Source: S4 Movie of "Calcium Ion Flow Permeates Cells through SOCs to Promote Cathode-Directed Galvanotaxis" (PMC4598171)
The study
The authors culture primary mouse skin fibroblasts (from postnatal day 1 mice) in a narrow PDMS chamber, pass direct current through it via agar bridges, film the cells, and test which ions, channels and signalling pathways matter for their migration.

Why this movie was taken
It is part of the tests of calcium entry. Four panels show separately treated fibroblasts in the field (5 V/cm in these experiments): Sr2+, a calcium substitute (top left; 100 µM in the text, 1 mM in a legend); Gd3+, 100 µM (top right); Ni2+, 300 µM (bottom left); La3+, 200 µM (bottom right). The last three are inorganic calcium channel blockers. There is no untreated panel. Transmitted-light time-lapse; the green tint is not described as a fluorescent marker. The arrow marked EF points right, by usual convention towards the cathode. Recording was one image per 6 min for 7 h; printed labels run from 1h to 7h. Scale bar 100 µm.

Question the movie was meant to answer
How do fibroblasts move and orient in an electric field under each of these four ion treatments?

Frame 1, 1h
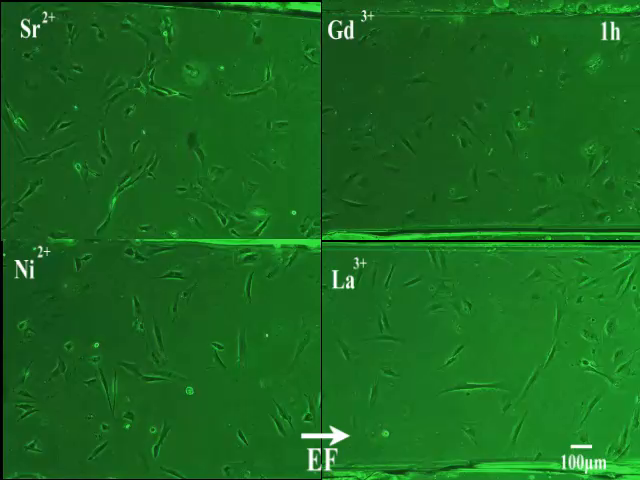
These are primary mouse skin fibroblasts, attached to the chamber floor and crawling individually. A fibroblast normally moves by pushing out an actin-rich lamella, gripping the substrate through integrin adhesions, and using myosin II to pull the body forward and release the tail. Calcium entry helps to tune contraction and adhesion turnover. At 5 V/cm, a cell spanning 50 µm along the field has about 25 mV across it, depolarising its cathode-facing membrane and hyperpolarising its anode-facing side. The field could also drag charged surface proteins along the membrane. Either effect could tell the cell which end should lead.

The experiment asks whether calcium entry carries that signal. Gd3+ is best known for blocking stretch-activated channels, Ni2+ for some voltage-gated channels, and La3+ for a broad range; Sr2+ passes through many calcium channels and partly substitutes for calcium.

The 1h label probably marks the first hour in progress, since seven equal labels fill the seven-hour recording, so this is close to its start. Most cells in all four conditions are spread, so none of the treatments has caused wholesale detachment. Spindle and polygonal cells point in mixed directions with no shared front; only Ni2+ cells already lean slightly across the field. Sr2+ cells partly form touching chains, La3+ cells include long spindles, and Gd3+ cells look shorter, perhaps from treatment or plating differences. One frame cannot show migration.

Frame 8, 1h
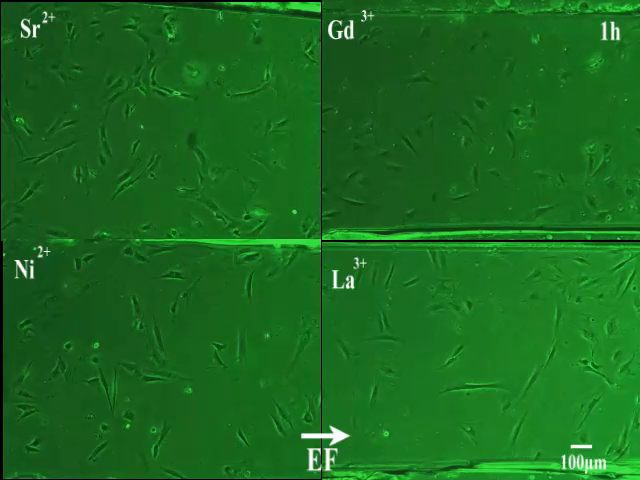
The fibroblasts are reshaping and testing contacts, but in none of the four conditions do they yet move together along the field. The clearest event is in Sr2+: the lowest cell of an oblique chain lets go of its neighbours and recoils quickly into a compact, bright, rounded body near the chamber wall, while the cells above stay attached. A recoil this fast suggests that the cell was under actomyosin tension and that its cell–cell contact or adhesions gave way. So contractility appears to persist with Sr2+ present. The recoil runs mostly across the field, so it says little about directional sensing.

Nearby, a bright, compact Sr2+ cell flattens into two side-by-side bodies, possibly daughters after division, though respreading beside a neighbour could look the same.

The Gd3+, Ni2+ and La3+ cells mostly hold their positions and mixed orientations, with small shape changes. This interval is probably too short to separate blocked guidance from slow crawling or a delayed response.

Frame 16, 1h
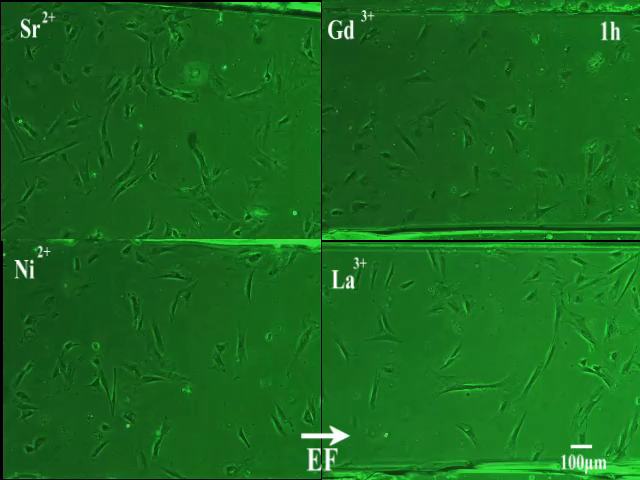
The fibroblasts are still remodelling individually in all four conditions, without a shared advance along the field. In Sr2+, the two compact bodies seen earlier flatten into thinner shapes lying mostly across the field. That fits daughters respreading after division, but does not rule out two neighbours. Beside them, a fibroblast lengthens towards the cell above and helps form a long, nearly transverse strand, so protrusion and adhesion continue with Sr2+ present.

Some Gd3+ cells spread or lengthen, while some Ni2+ cells change between compact and extended shapes. In La3+, a spindle and its neighbour come to look like one three-armed outline, probably through contact or overlap, and the lower end of the long oblique strand shortens. The long spindle parallel to the field stays nearly in place.

None of the blockers has therefore frozen the actin and adhesion machinery. Shape change is a weaker test than net travel, and most cells have moved less than a body length, so guidance cannot yet be judged.

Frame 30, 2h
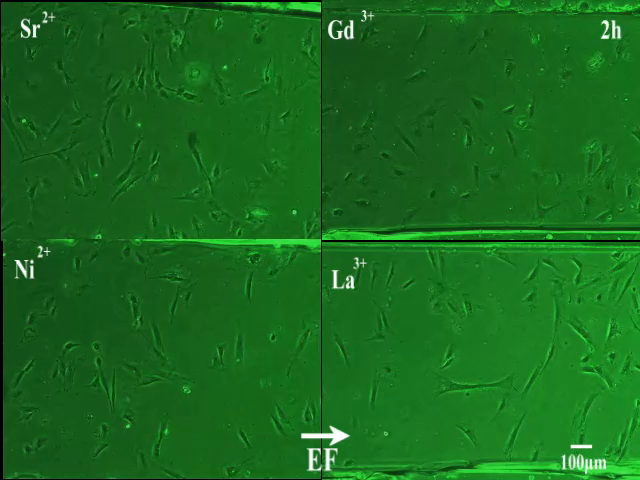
The fibroblasts are starting to turn across the field in all four conditions, while travel along it is still too small to judge. Process by process, transverse axes become commoner and field-parallel ones rarer in every group, so the turning does not depend on which ion is present. Sr2+ cells as a group shift slightly towards the cathode, but the shift is close to the uncertainty.

The most informative exception is the long La3+ spindle lying parallel to the field: it stays in place but broadens a fan-shaped lamella at both ends, becoming a dumbbell nearly 400 µm long. Actin-driven protrusion therefore still works in La3+, yet neither the cathode-facing nor the anode-facing end has won. Probably two balanced fronts are pulling against each other. Nearby, the three-armed outline draws in its arm along the field.

In Sr2+, a forked, compact cell becomes a slim spindle lying across the field, while the long oblique spindle at the side sprouts a broad branch from its middle. The cell that recoiled to the chamber wall earlier now rounds up fully and stays rounded; this could be entry into mitosis or weak adhesion. Gd3+ and Ni2+ cells spread or retract locally and mostly hold position.

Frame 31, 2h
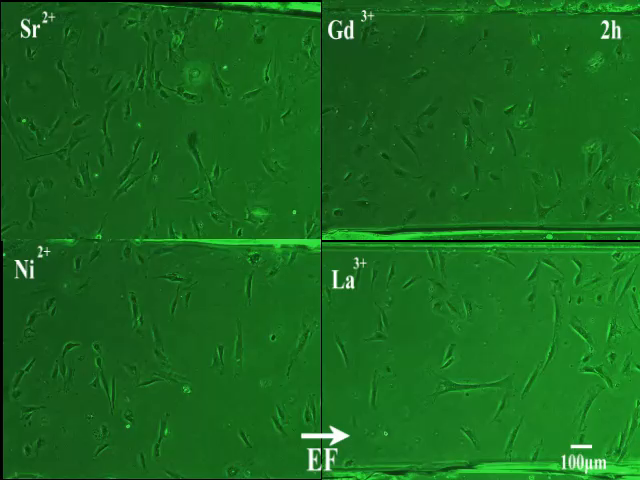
The fibroblasts keep turning one by one, and the clearest extensions run across the field rather than along it; because compression refreshes the picture here, these changes probably built up over the preceding half hour rather than suddenly. In Sr2+, a compact cell near the upstream side stretches into a slim transverse spindle, and a cell lower down also extends a process across the field. Meanwhile the branched spindle lying nearly along the field splits its labour: its cathode-side half broadens into a transverse, fan-like body, and its anode-facing half becomes a long thin tail. That is the first cell to look polarised towards the cathode. Transverse alignment may help because a cell lying across the field has a smaller voltage drop between its ends, but some cells remain oblique.

Ni2+ cells also lengthen transversely in places, and one spindle reaches towards the field-parallel pair below it, so Ni2+ has not stopped protrusion. In La3+, the long oblique strand becomes a smoother, more continuous arc, probably two cells meeting end to end. The field-parallel dumbbell stays put, so neither of its ends has won. Gd3+ cells change shape locally. This step is too short to show travel.

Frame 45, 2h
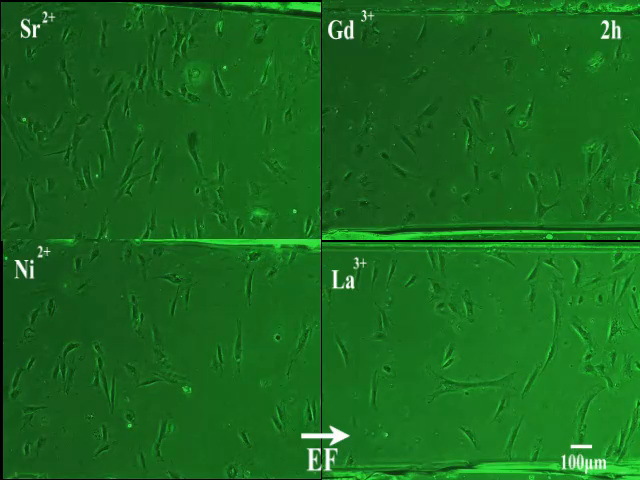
The Sr2+ fibroblasts are now migrating towards the cathode: tracked cell bodies shift that way by about 17 µm/h on average while fixed marks in the same panel stay still. The way they do it is visible in their processes, because those withdrawn lie mostly along the field and point to the anode. The polarised cell near the upstream edge pulls in roughly 100 µm of its thin anode-facing tail while its broad, transverse body holds the cathode side. Near the lower wall, a cell draws in its long anode-facing process and contracts into a compact body, and an oblique cell on the downstream side loses its anode-facing arm. This looks like rear retraction, probably by actomyosin contraction where trailing adhesions weaken, so one set of events both turns a cell across the field and moves it forward. Contact between neighbours might also guide the turning.

The blocker groups turn as well but do not travel. Some Gd3+ cells lengthen obliquely or transversely, and Ni2+ spindles keep mostly transverse or oblique axes, yet neither shows measurable drift. In La3+, the dumbbell still lies along the field; its anode-facing fan forks, but neither end leads. Sr2+ cells now differ from the blocker groups in travel rather than in orientation.

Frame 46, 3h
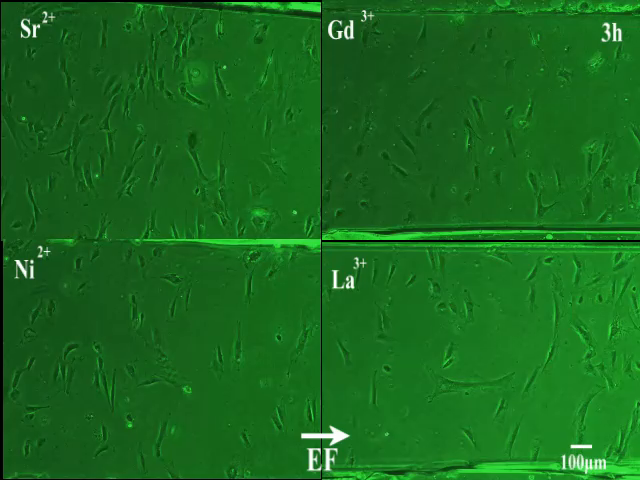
The Sr2+ fibroblasts are still choosing their axes by extending some processes and withdrawing others; this step is too short to add to the cathodal travel already seen, and its changes probably accumulated before the picture was refreshed. Near the middle of the lower half, a short spindle now carries a long, very thin process almost straight across the field, with its body in the same place. In the cluster on its anode side, a cell has pulled in a long oblique process and become compact. Both changes fit transverse alignment, with actin-driven growth at a cell's transverse ends and contraction elsewhere.

The bias is not strict, though: higher up, a compact, irregular cell becomes a smooth spindle that slants substantially along the field. Its neighbours or local adhesion may outweigh the field cue there.

In Gd3+, some cells lengthen obliquely near the cathode-side lower corner, and a Ni2+ cell near the upper wall shortens its anode-facing tip. The La3+ dumbbell remains parallel to the field and nearly stationary, so it still has no dominant front.

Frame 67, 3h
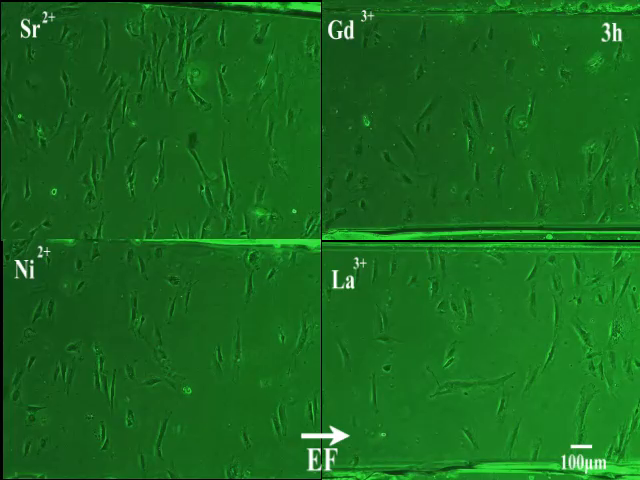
The Sr2+ fibroblasts now share a transverse axis and keep crawling towards the cathode broadside, at roughly 10–17 µm/h. On the anode side of the middle, the branched cell finishes pulling in its anode-facing tail and ends as a spindle across the field, displaced towards the cathode. The star-shaped cell on the cathode side narrows transversely and shifts about 30 µm the same way. The field therefore appears to set both which processes survive and which flank of a transverse cell leads. Near the lower anode-side corner, a compact cell rounds quickly into a bright ring and the long spindle beside it shortens. Mitotic entry or loss of adhesion could explain the ring.

Transverse reshaping is just as clear under the blockers. In Gd3+, the multi-armed cell by the lower wall loses its cathode-facing arm, and in Ni2+ a slanted cell near the lower wall becomes more upright. A thinly spread Gd3+ cell towards the anode also gathers into a bright compact body. The treatments have not abolished reorientation, yet Gd3+ and Ni2+ cells drift by only about 3 µm/h and La3+ cells hardly at all. The La3+ dumbbell's broad anode-facing fan shrinks, but the cell neither turns nor travels. Alignment and travel have come apart.

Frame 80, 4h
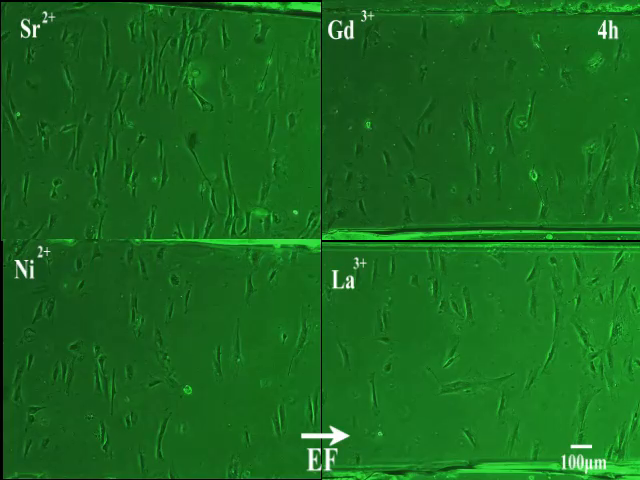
The rounded Sr2+ fibroblast near the lower anode-side corner was in mitosis: about half an hour after rounding, its bright ring becomes two-lobed, then separates into two bodies that begin to flatten. This settles the earlier choice between division and lost adhesion for that cell. With Sr2+ present, the cell can still complete division and restart spreading. The daughters lie one above the other across the field, but one division cannot show that the field sets the division axis.

Elsewhere in Sr2+, contraction continues. Near the middle, a curved spindle gathers its upper part into a compact body with a thin tail, and the oblique cell beside it thins its process to a thread, probably stretched under tension. Most cells stay transverse, although one on the anode side puts out a short arm along the field. The population keeps moving towards the cathode at about 10 µm/h.

A Gd3+ cell near the lower wall rounds quickly, leaving a thin strand, which could be mitotic entry or detachment, and the compact Gd3+ cell higher up stays bright. The La3+ dumbbell's anode-facing fan keeps narrowing without clear advance, and Ni2+ cells barely change. The blocker groups remain almost stationary.

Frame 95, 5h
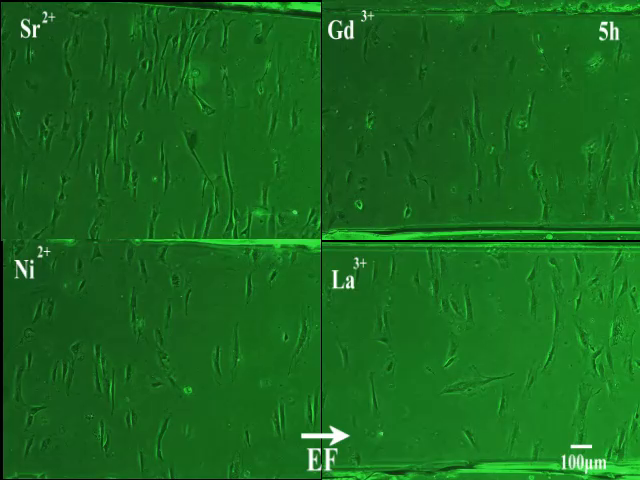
Cell division also continues under Gd3+. The cell that rounded near the lower wall was in mitosis: it becomes two-lobed, pinches into a pair stacked mostly across the field, and the pair then flattens quickly into elongated shapes. That settles the earlier choice against detachment. Two more Gd3+ cells, near the anode-side lower corner, round up one after the other. Mitotic entry is now the likelier reading for them, though loss of adhesion remains possible. The bright compact cell higher on the anode side flattens, so spreading also works with Gd3+ present.

In Sr2+, the new daughters narrow into a slim transverse strand, still joined by a thin bridge, and the anode-side cell loses its arm along the field, again favouring transverse processes. The thin thread near the middle persists, so its attachments hold. The population still travels towards the cathode at about 10 µm/h.

The La3+ dumbbell draws its anode-facing fan into a shorter taper and raises a small triangular lobe on its flank, but its cathode-facing tip hardly advances: this is retraction and local protrusion, not migration. Ni2+ cells mostly keep their positions and axes. Neither they nor the Gd3+ and La3+ cells show clear directed travel.

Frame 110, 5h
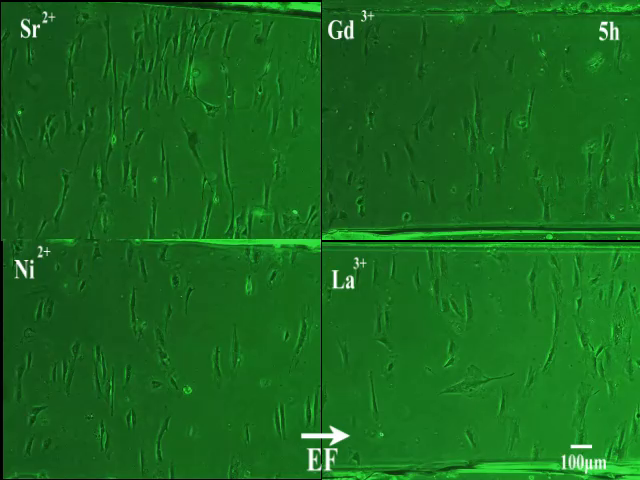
The La3+ dumbbell, long fixed along the field, keeps the triangular lobe on its flank without enlarging it much, while its anode-facing taper shortens a little and its cathode-facing tip stays put. New actin-driven protrusion on the flank could be a first step in turning, but the long axis has not rotated.

In Gd3+, one of the two rounded cells near the anode-side lower corner divides into bodies stacked across the field, which flatten quickly, confirming mitosis there. The other stays round, though its brightness begins to fade at the end. In Sr2+, a transverse spindle gathers into a small bright body while keeping thin processes at both ends, and a second cell near the lower wall also compacts. A Ni2+ spindle near the upper wall compacts too. These could be mitotic entry or contraction.

The Sr2+ cell with the stretched thread grows a tapered process at its opposite end, becoming more spindle-shaped. The new daughters and a neighbour below them merge into one long transverse strand. Sr2+ cells still edge towards the cathode, whereas Gd3+, Ni2+ and La3+ cells show little net travel.

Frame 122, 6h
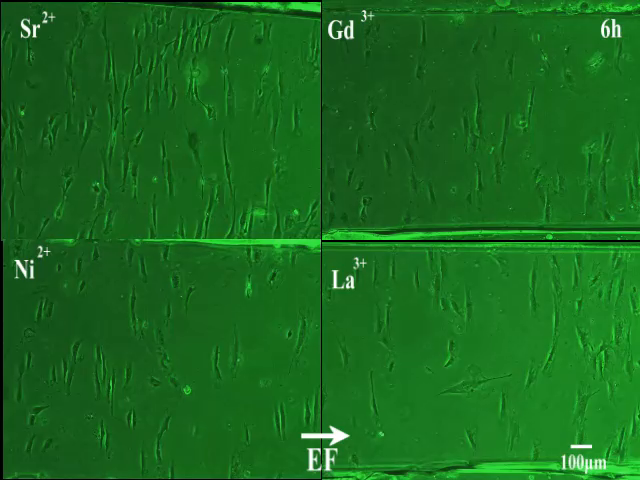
The Sr2+ fibroblasts are still completing division while the population keeps its transverse axis and its cathodal travel slows to about 3 µm/h, perhaps because cells now crowd end to end. The small bright cell near the middle that kept thin processes at both ends becomes two-lobed, then flattens into slim bodies along the same transverse line, so mitosis is now more likely than simple contraction. Its retained processes may have guided respreading, which would let daughters inherit the mother's axis. The compact cell near the lower wall also loses its rounded shape, while another Sr2+ cell on the anode side becomes compact. The cell with the long field-parallel lamella narrows and swings towards the transverse axis.

In La3+, the dumbbell's flank lobe thins instead of enlarging, so the turn suggested earlier has not followed; the cell remains along the field. A nearby forked La3+ cell smooths into a more transverse shape. The round Gd3+ cell by the lower wall loses its bright rim and flattens where it lies, as a single darker body putting out small processes. It therefore regained its grip rather than detaching, and no daughters are visible. The compact Ni2+ cell near the upper wall becomes elongated and pinched, possibly dividing. The blocker groups still show little travel.

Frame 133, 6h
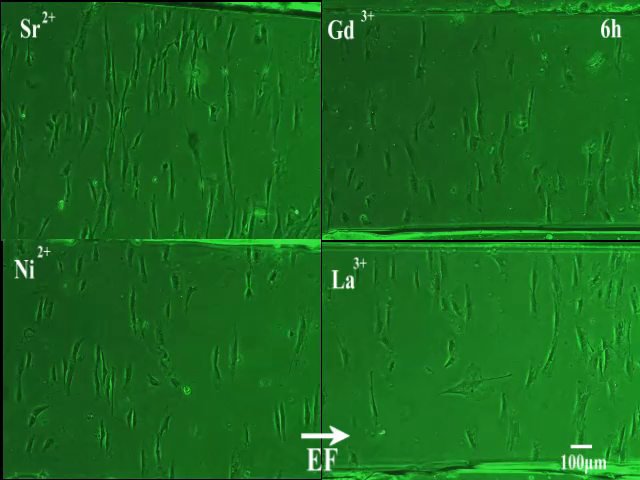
The Sr2+ fibroblasts keep contracting and respreading along the transverse axis while creeping slowly towards the cathode. On the anode side, the long strand reaching towards the lower wall first thins its connection to the compact body above. Its lower part then gathers slowly into a narrow ring and finally brightens into a small rounded mass. That could be mitotic entry or tension pulling in a weakly attached cell. Nearby, the compact irregular cell flattens into slimmer transverse shapes, and a small dark body bulges out beside the upper end of a central spindle. The cell with the curved tail is a clear case of directed crawling: its body has edged towards the cathode while its tail, still anchored on the anode side, stretches to a thread that holds.

In Ni2+, the pinched cell by the upper wall loses its brightness and flattens into an hourglass lying across the field, which strengthens the case for division, although separation is not clear. The La3+ dumbbell's flank lobe widens again while both tips stay put, so that protrusion fluctuates without turning the cell. A neighbouring La3+ cell loses its cathode-facing arm, and Gd3+ cells reshape locally. These three groups still hold position.

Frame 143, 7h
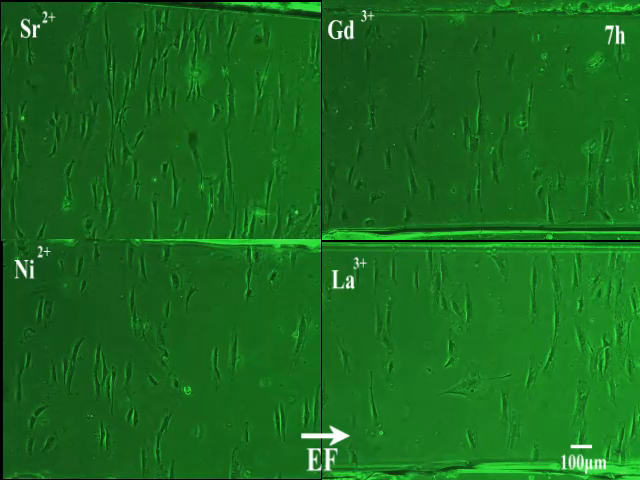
The Sr2+ fibroblasts respread after contracting, and the transverse axis persists. The small rounded mass on the anode side flattens quickly into an irregular patch below its upper body, without visibly forming two lobes. This favours a transient pull by actomyosin over mitotic entry, although a brief division could have been missed. Near the middle, the lower end of a short oblique cell meets its neighbours and the junction looks forked, so some axes still escape the transverse bias. Beside the lower wall, a rounded body appears, hazy before sharpening, where a wall-attached cell had been reaching upwards; that cell has probably drawn in its long process and gathered itself, though a drifting cell cannot be excluded.

In La3+, a cathode-side cell broadens across the field, while the dumbbell remains parallel to it with both tips in place. In Ni2+, the hourglass cell by the upper wall thins without clearly separating into daughters, so its division stays unconfirmed. Gd3+ cells reshape locally. Most spindles in all four conditions now lie across the field, but only the Sr2+ cells have shifted clearly towards the cathode. Alignment and directed travel are therefore separable: the first survives every treatment, the second is weak or absent with the three blockers.

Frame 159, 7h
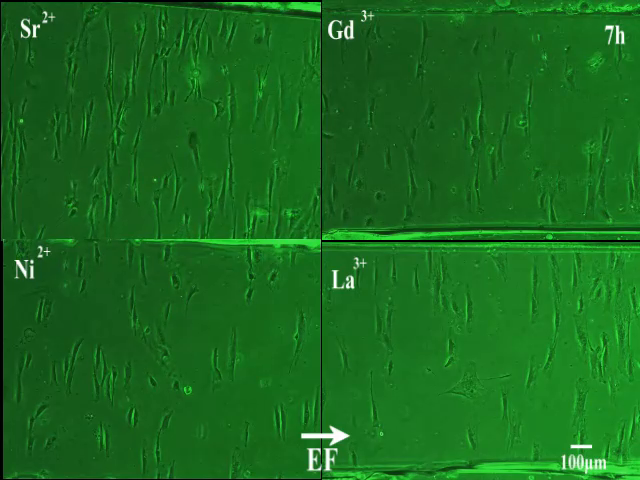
The Sr2+ fibroblasts finish the movie still joining and lengthening along the transverse axis. Near the middle, the spindle below the oblique cell stretches upwards into a long, slim body across the field until its tip meets the oblique cell's lower end. The oblique cell tilts only slightly further upright, so the pair now forms one end-to-end transverse line, with contact as well as the field probably shaping it. Just towards the cathode, a fibroblast sends a thin process across the field and lengthens into a tapered spindle. The cell held by the stretched thread broadens into a crescent on its cathode side, yet the thread still holds, so its front spreads while its rear stays anchored.

In La3+, the dumbbell's flank lobe grows again and makes the cell more star-shaped, while its cathode-facing process stays put: new protrusion, but still no turn. In Ni2+, the hourglass cell by the upper wall now looks like two bodies, which strengthens the case for division. Among the central Gd3+ spindles, a compact cell already in place brightens at its rim, perhaps starting to round up. Sr2+ cells still creep towards the cathode at about 5 µm/h, while the blocker groups barely move, so the blockers leave protrusion and transverse alignment intact but not directed travel.

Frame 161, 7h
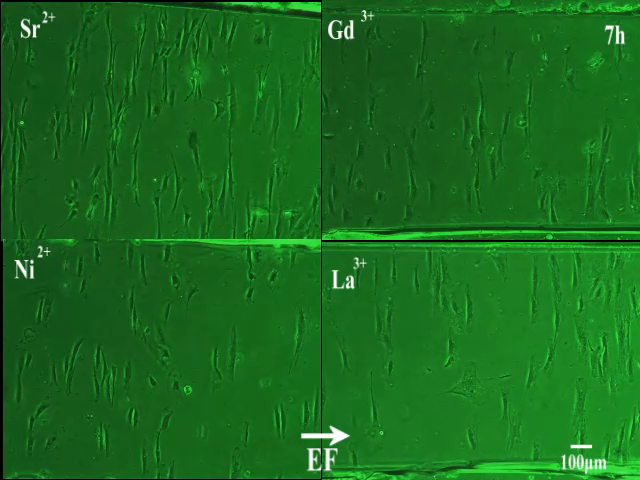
The Sr2+ fibroblasts are still contracting and regripping at the end. In the lower part of the population, towards the anode, a long transverse cell loses the stalk that tied it to the lower wall and shortens abruptly into a broader, irregular body below a slender neighbour that was already separate. Its lower adhesion has probably given way under actomyosin tension, letting the cell recoil along its own axis. The body is not a clean bright ring, so mitotic rounding is less likely. Closer to the lower wall, a short compact cell puts out small arms and becomes forked, so protrusion continues beside contraction. The thread-held crescent keeps its attachment.

The Gd3+, Ni2+ and La3+ cells show no clear change, and the La3+ dumbbell still lies along the field with neither end leading. Over the whole movie, then, fibroblasts in all four conditions settle mostly across the field, but only the Sr2+ cells advance clearly towards the cathode, by about 9 µm/h on average, against 0–1.5 µm/h with the blockers. The simplest reading is that calcium-permeable channels, through which Sr2+ can probably pass, are needed more for directed travel than for turning across the field.

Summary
A fibroblast crawls by extending actin-rich processes, gripping through adhesions and retracting weakly held parts with myosin. A field can bias which processes survive, and calcium entry is one candidate link. At the start, cells in all four treatments are spread, with mixed axes. Within the first two hours all four groups turn across the field at similar rates, and they stay that way to the end. Sr2+ cells also migrate: they pull in anode-facing tails and move broadside towards the cathode, fastest in about the second and third hours (about 17 µm/h) and slower after the fifth (3–6 µm/h), averaging about 9 µm/h. Gd3+, Ni2+ and La3+ cells keep reshaping but barely travel (0–1.5 µm/h). Cells meanwhile divide and respread in Sr2+ (fourth hour) and Gd3+ (fourth and fifth hours). The likeliest account is that transverse alignment and directed travel are separable, and that the blockers weaken the second but not the first.

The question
Largely answered. Orientation: under all four treatments fibroblasts end mostly perpendicular to the field, to a similar degree; compare the opening frame with the end of the second hour and the last frames. Perpendicular alignment is common in galvanotaxing cells (PMC12193095). Migration: Sr2+ cells move clearly towards the cathode, with about four in five tracked bodies displaced that way and almost none the other way, while fixed marks stay still. The three blocker groups show little or no net travel. In the study's separate movie of untreated fibroblasts at 5 V/cm, cells likewise align across the field and move cathodally, so the Sr2+ cells behave like untreated ones and the blocker groups do not. Limits remain: no untreated or no-field panel was filmed alongside, calcium entry was not measured, trivalent ions may also act on surface charge or adhesion, and loss of travel could reflect reduced motility as much as lost guidance.

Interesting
First, alignment survives when travel does not. Either turning needs less calcium entry than crawling, or it uses another sensor. Confidence is high in the dissociation, moderate in a calcium explanation. Vary each blocker's dose while imaging intracellular calcium, and score orientation and displacement in the same cells.

Second, one very long La3+ cell stays parallel to the field throughout, growing a flank lobe by the fourth to fifth hour and ending star-shaped. At roughly 350–440 µm it would have about 175–220 mV across it, yet neither end leads; its anode-facing end shortens while the cathode-facing tip stays put. Strong end adhesions may trap it. Confidence is high in the persistence, low in the cause, and it could be two cells. Label nuclei and adhesions, then sever one end by laser.

Third, dividing Sr2+ and Gd3+ cells place daughters in line across the field, and these respread along that axis. In other cells, retraction fibres guide spindle positioning and give a memory of interphase shape (PMC7614879), so daughters may inherit orientation. Confidence is low, from few divisions. Measure spindle angles with and without field, including in rounded cells without processes.

